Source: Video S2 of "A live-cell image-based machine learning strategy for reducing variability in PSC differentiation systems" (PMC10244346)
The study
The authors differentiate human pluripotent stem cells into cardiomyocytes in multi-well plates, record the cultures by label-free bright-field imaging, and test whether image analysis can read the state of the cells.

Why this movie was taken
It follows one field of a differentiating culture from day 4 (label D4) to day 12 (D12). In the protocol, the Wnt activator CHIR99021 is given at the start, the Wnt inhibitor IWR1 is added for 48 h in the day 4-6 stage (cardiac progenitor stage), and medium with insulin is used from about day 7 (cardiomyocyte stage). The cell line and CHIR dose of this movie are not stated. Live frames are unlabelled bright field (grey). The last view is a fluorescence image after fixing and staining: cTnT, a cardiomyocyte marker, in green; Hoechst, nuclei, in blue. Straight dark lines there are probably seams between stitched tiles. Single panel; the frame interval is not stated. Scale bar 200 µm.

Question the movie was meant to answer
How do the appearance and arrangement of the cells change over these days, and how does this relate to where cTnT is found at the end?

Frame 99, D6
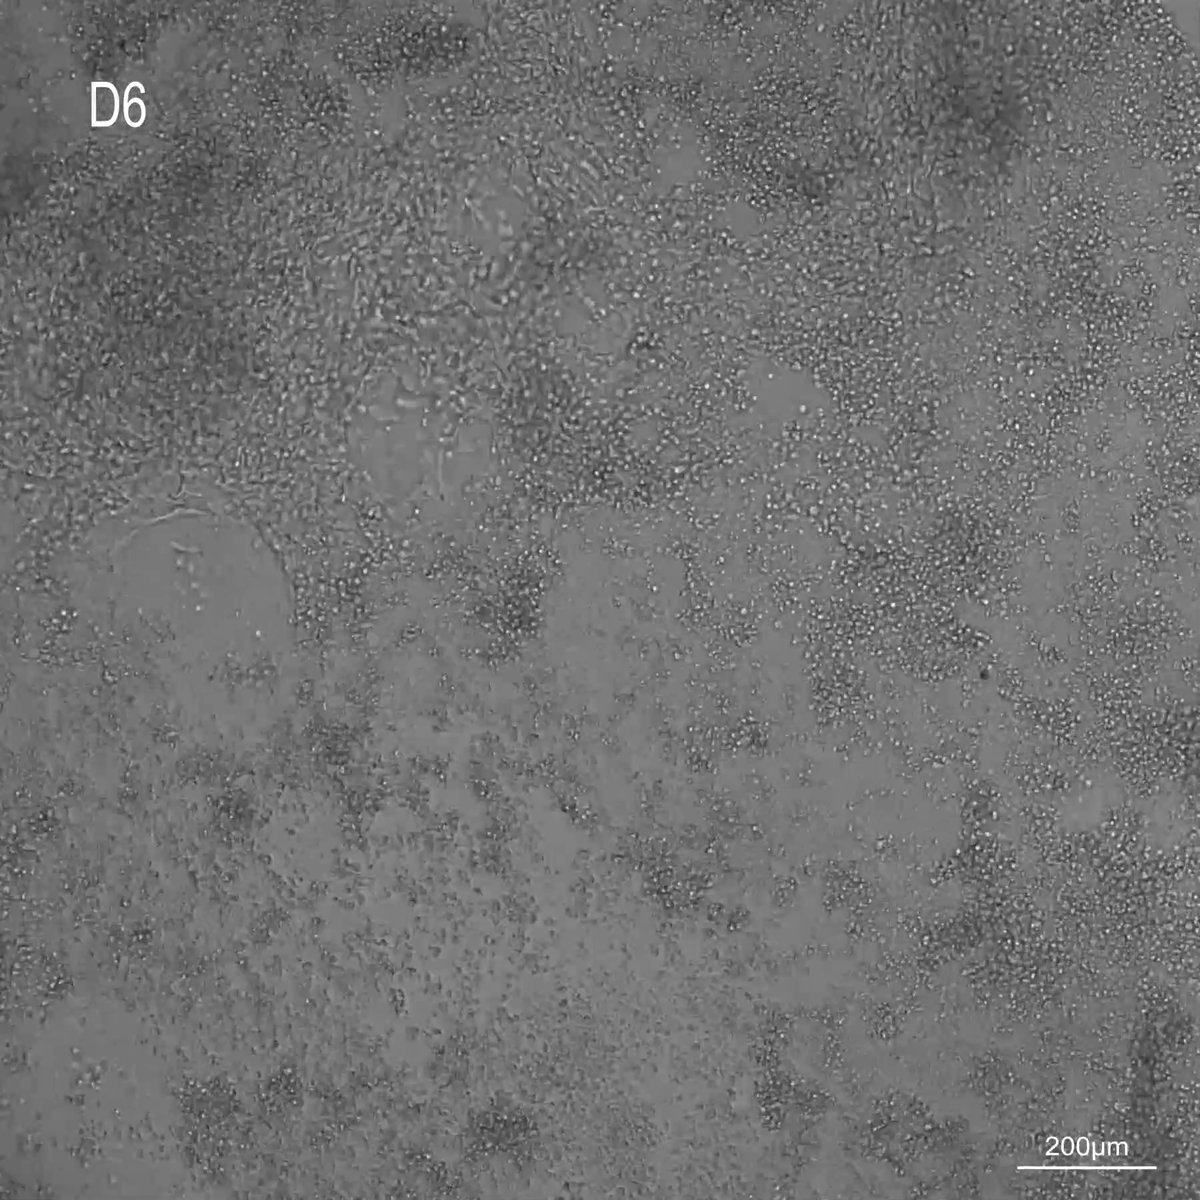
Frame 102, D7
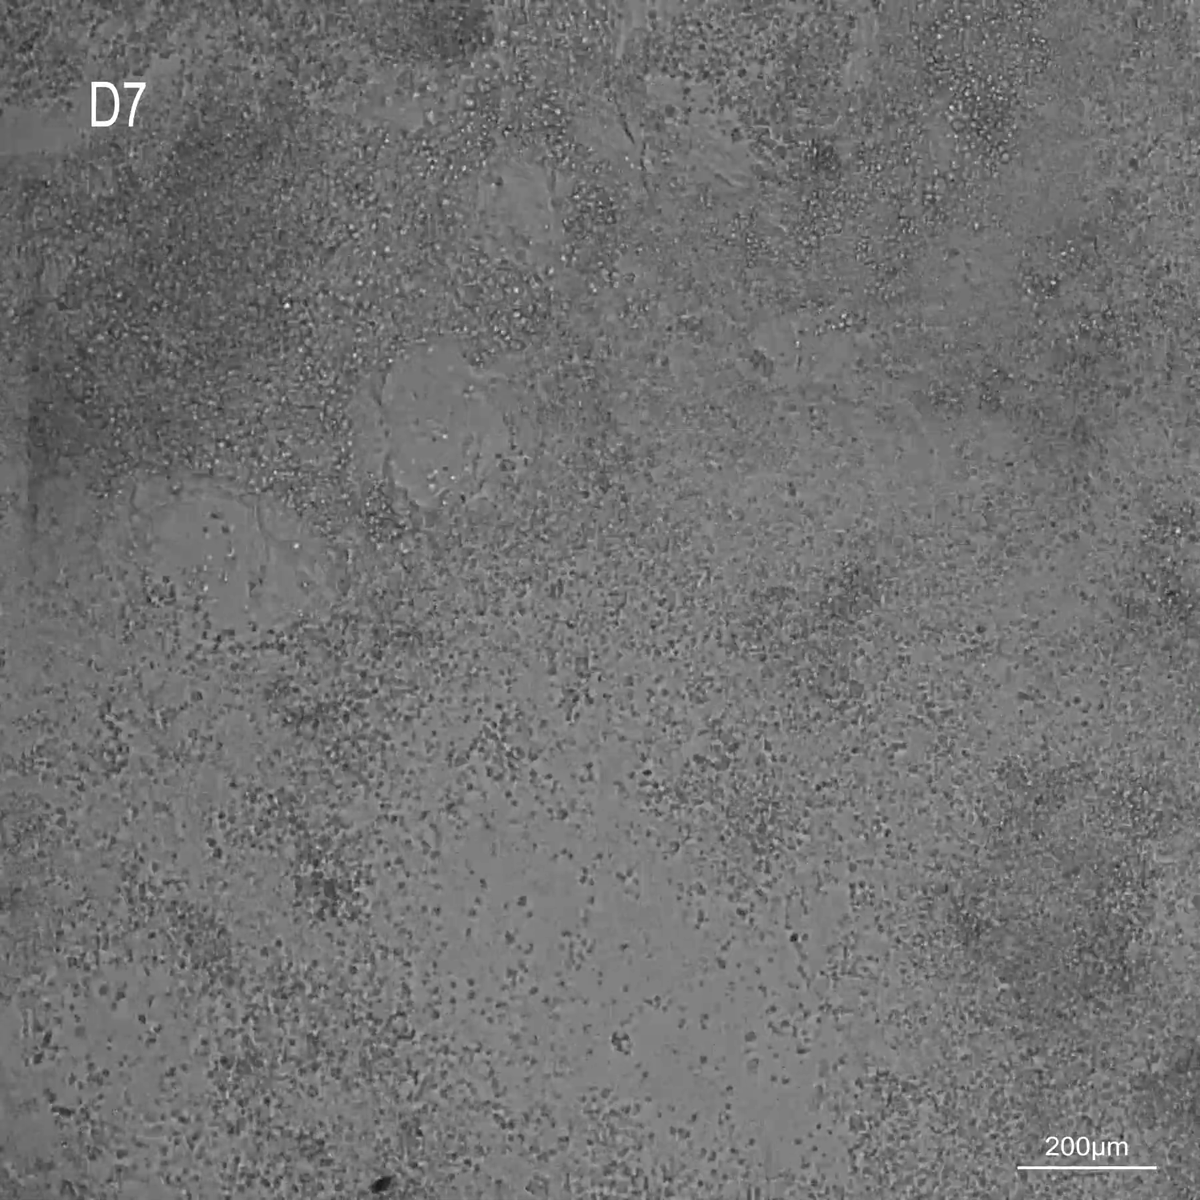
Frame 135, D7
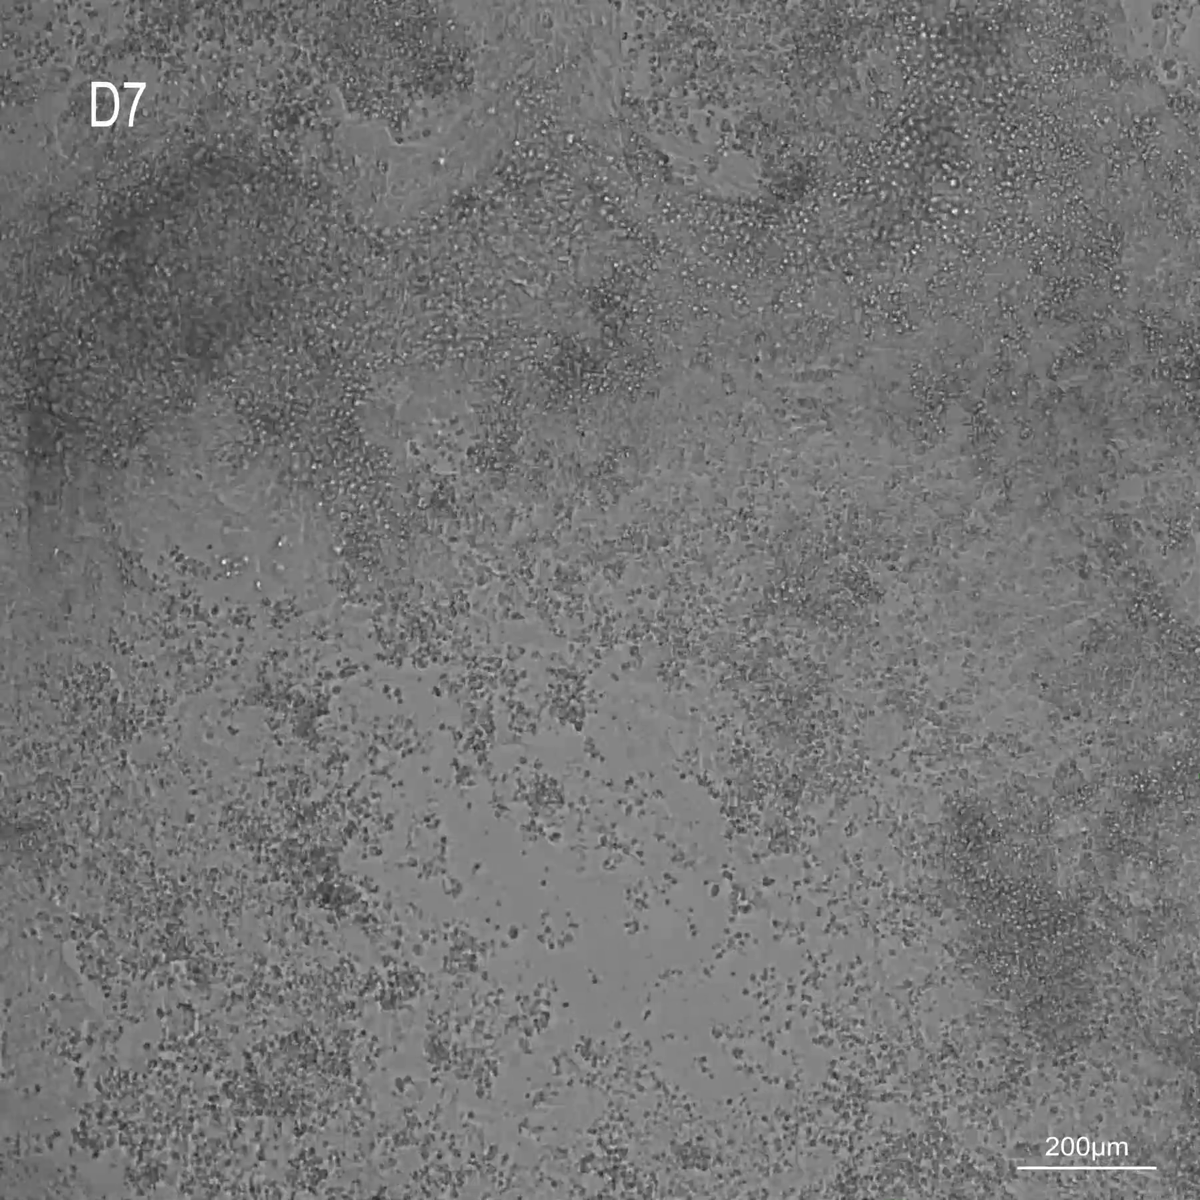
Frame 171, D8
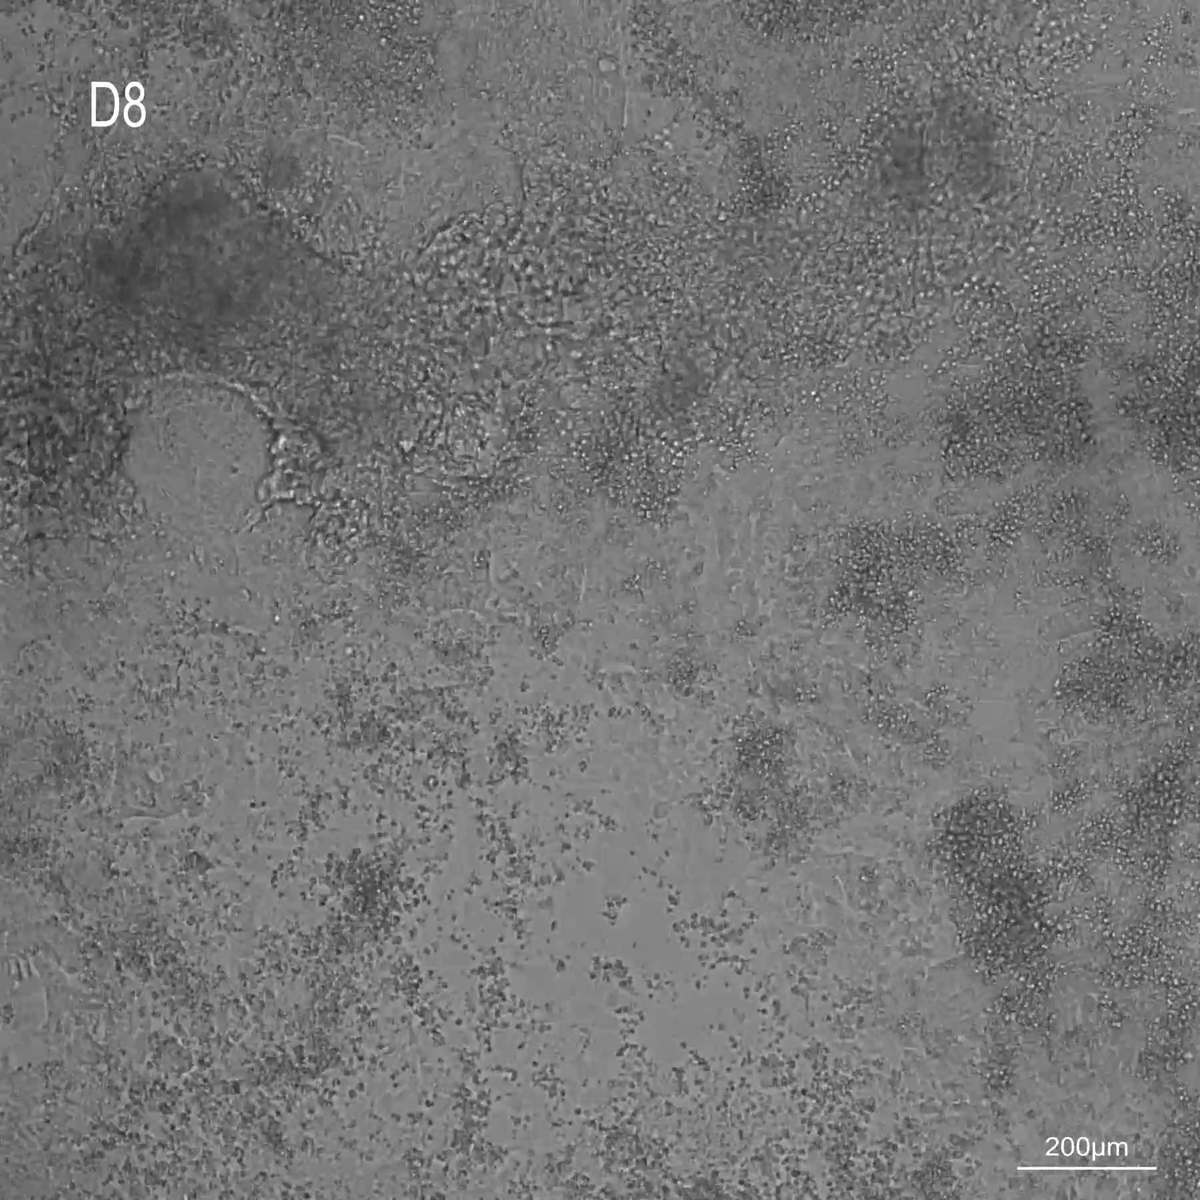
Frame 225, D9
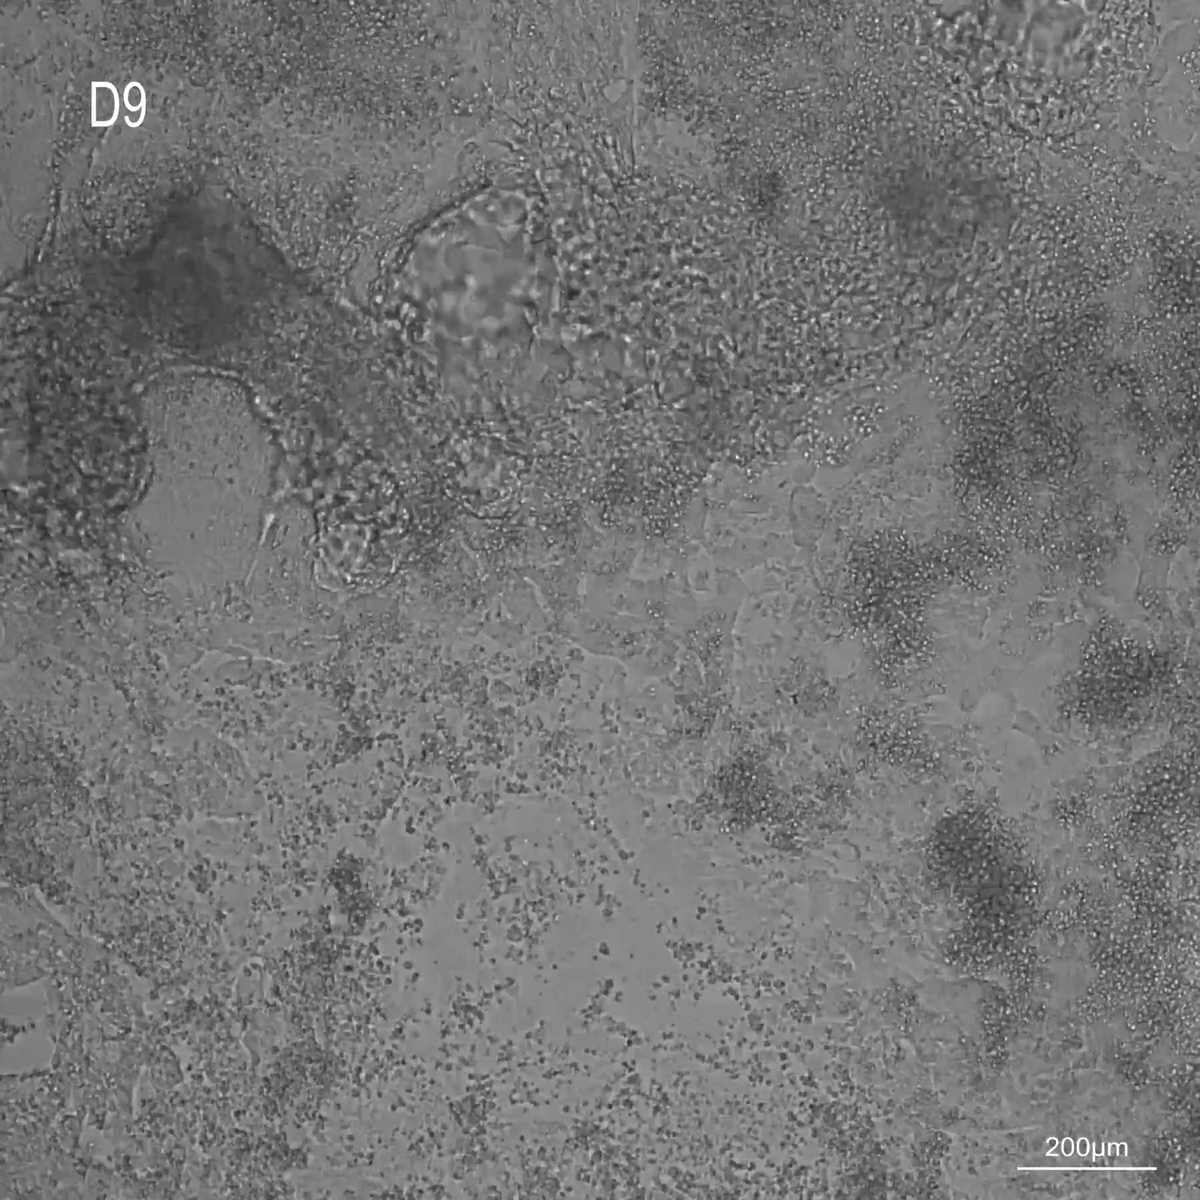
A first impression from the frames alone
The densest early tissue, traceable from about day 6, ends as the Hoechst-rich, cTnT-weak mound, while its less dense neighbours become cTnT-positive. Seen: a dark, closely packed area in the upper left from days 6-7 draws into the mound by day 8. At the end, the mound's triangular shape coincides with strong blurred Hoechst and weak cTnT. The lobes, dome and wedge, which arose from less dark bands beside it, are cTnT-positive. Known: in other PSC cultures, local density and effective CHIR exposure bias mesoderm yield. Inference: a cTnT-weak domain may already be set apart by days 6-7, so early density would mark a non-cardiac fate instead of simply promoting muscle. The early dark area was larger than the final mound, so some of its cells may have joined the lobes. Poor antibody penetration is an alternative, although the thick lobes stained brightly.

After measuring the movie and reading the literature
Dark early patch becomes a non-muscle mound
In one field, a dark patch of cells visible around day 6-7 of heart-muscle differentiation contracts into a nucleus-rich mound that stains weakly for the heart-muscle protein troponin, but a neighbouring, almost equally dark area ends in bright muscle, and the paper already shows that colony-centre and day-6 non-cardiac regions mostly fail to become muscle.

The tests that would settle this (sections, lineage markers and days 0-3 of this field) are not available, and the tests I could run on darkness as a fate mark came out mixed.

What is seen concerns one mound in one field. A dark upper-left patch contracts between days 7 and 8 into a smooth mound flanked by two lobes. At the end it is rich in nuclei and poor in troponin: green 68 against 150 in both lobes over a background of 46, with Hoechst 117 against 123 and 108. Relative to nuclear signal that is four to five times less cTnT. Weak green remains. Tracked back, the mound stays in the darkest 2-5% of the crop at all six checkpoints to late day 6, with a field jump at the D6/D7 step.

The phrase "less dense neighbours" holds for two of three. Left-lobe tissue was at the 10-14th percentile on days 7-8, and 19-26% of the darkest points from frames 106-151 end in it, yet it became strongly cTnT-positive. Edge shading may add to its darkness. Across 851 tracked points the brightness-cTnT correlation changes sign with alignment. Texture marks the mound clearly only by day 8.

Video S1, also one field, gives mixed support. Positive area falls from 0.70 just outside the original colony to 0.10 deep inside. The darkest tenth at day 7 is 26% positive against 53% elsewhere, but in deep colony the relation reverses. Six of nine dark blobs at day 7 and nine of fourteen at day 12 end mostly negative, no better than chance.

The source paper already holds the main idea. Colony-centre cells often fail (Fig. 5); smooth dark mounds sit in cTnT-free holes (Fig. 2c); selected day-6 non-CPCs form Hoechst-rich balls with almost no cTnT (Fig. 3i). Figs 4 and 6 add nothing on this tracing. What remains is the history of one mound.

I read the mound as a region that failed to become muscle and rounded up, perhaps a colony interior. Cause, mechanism and identity are untested, and density is not shown to act. Poor antibody penetration is less likely, because equally Hoechst-bright lobes stained best, but it is not excluded.

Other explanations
1. Poor antibody penetration or optical screening in a thick mound (about 20%). For: strong blurred Hoechst, residual green. Against: 2 of 2 lobes have similar Hoechst and are the brightest cTnT objects, and no stained rim is seen. Decisive test (sections or clearing) cannot be run. 
2. Darkness reports thickness or packing and carries no fate information of its own (about 45%; compatible with the mound being non-cardiac). For: left-lobe history, 3 of 9 S1 D7 blobs ending cTnT-positive, blob rate inside the colony equal to base rate, inconsistent S2 correlation, reversed deep-colony AUC. Against: S1 D7-D8 brightness gives AUC 0.67-0.70 overall, outside and at shallow depth. 
3. Mound of non-troponin cardiac-related cells such as epicardial or stromal cells (about 10-15%, a version of the best explanation). WT1-positive layers surround CMs in another protocol (PMC8370973); no marker here. 
4. Shading, stitching or registration artefact (below 5% for the mound's existence). A left-edge gradient and a D6/D7 jump exist, but the triangular outline recurs in bright field and Hoechst.

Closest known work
Nearest, opened: PMC10244346 (source). Same culture; reports colony-centre failure and day-6 non-CPC fate and shows Hoechst-rich cTnT-negative mounds. What is left as new is only the trace of one mound back to a dark late day-6 patch, and that darkness alone is an unreliable mark. 
PMC13270429 (opened, passages): whole-image phase-contrast prediction of day-12 cTnT area; says seeding density and CHIR strongly influence outcome; no local tracing in the passages read. 
PMC8370973 (opened, passages): WT1-positive cells surround cTnT-positive CMs; the dense aggregates there are muscle, under another protocol. 
PMC13108843 (not opened, abstract only): actomyosin contractility blocks mesoderm induction; possible mechanism only. 
PMC8563935 (not opened, abstract only): cardiac induction at low initial density; investigates cell-density effects. 
Six keyword searches surfaced no paper tracing an early dense patch to a troponin-negative mound.

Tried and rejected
Darkness as a general fate rule: S1 blob counts at base rate, S1 depth-stratified AUC mixed (0.70, 0.69, 0.37), S2 rho -0.35 to +0.15 by alignment. The S2 test is weak even as a check: brightness at frame 343 itself gives rho -0.17 to -0.34, and the lack of exact bright-field/fluorescence registration limits it. Texture as the earliest mark: no separation at frame 97; S1 texture AUC at D7 is 0.37, later 0.57-0.63. Sections, lineage markers and early frames of this field could not be had. The first S1 colony mask was captured by the text label and discarded, then rebuilt; it slightly over-reaches the edge. S1 is one field with registration by eye and hand-placed ROIs in a check. Whole-field artefact rejected. The merged image was not used for cTnT because its green channel also carries Hoechst colour (median +21).

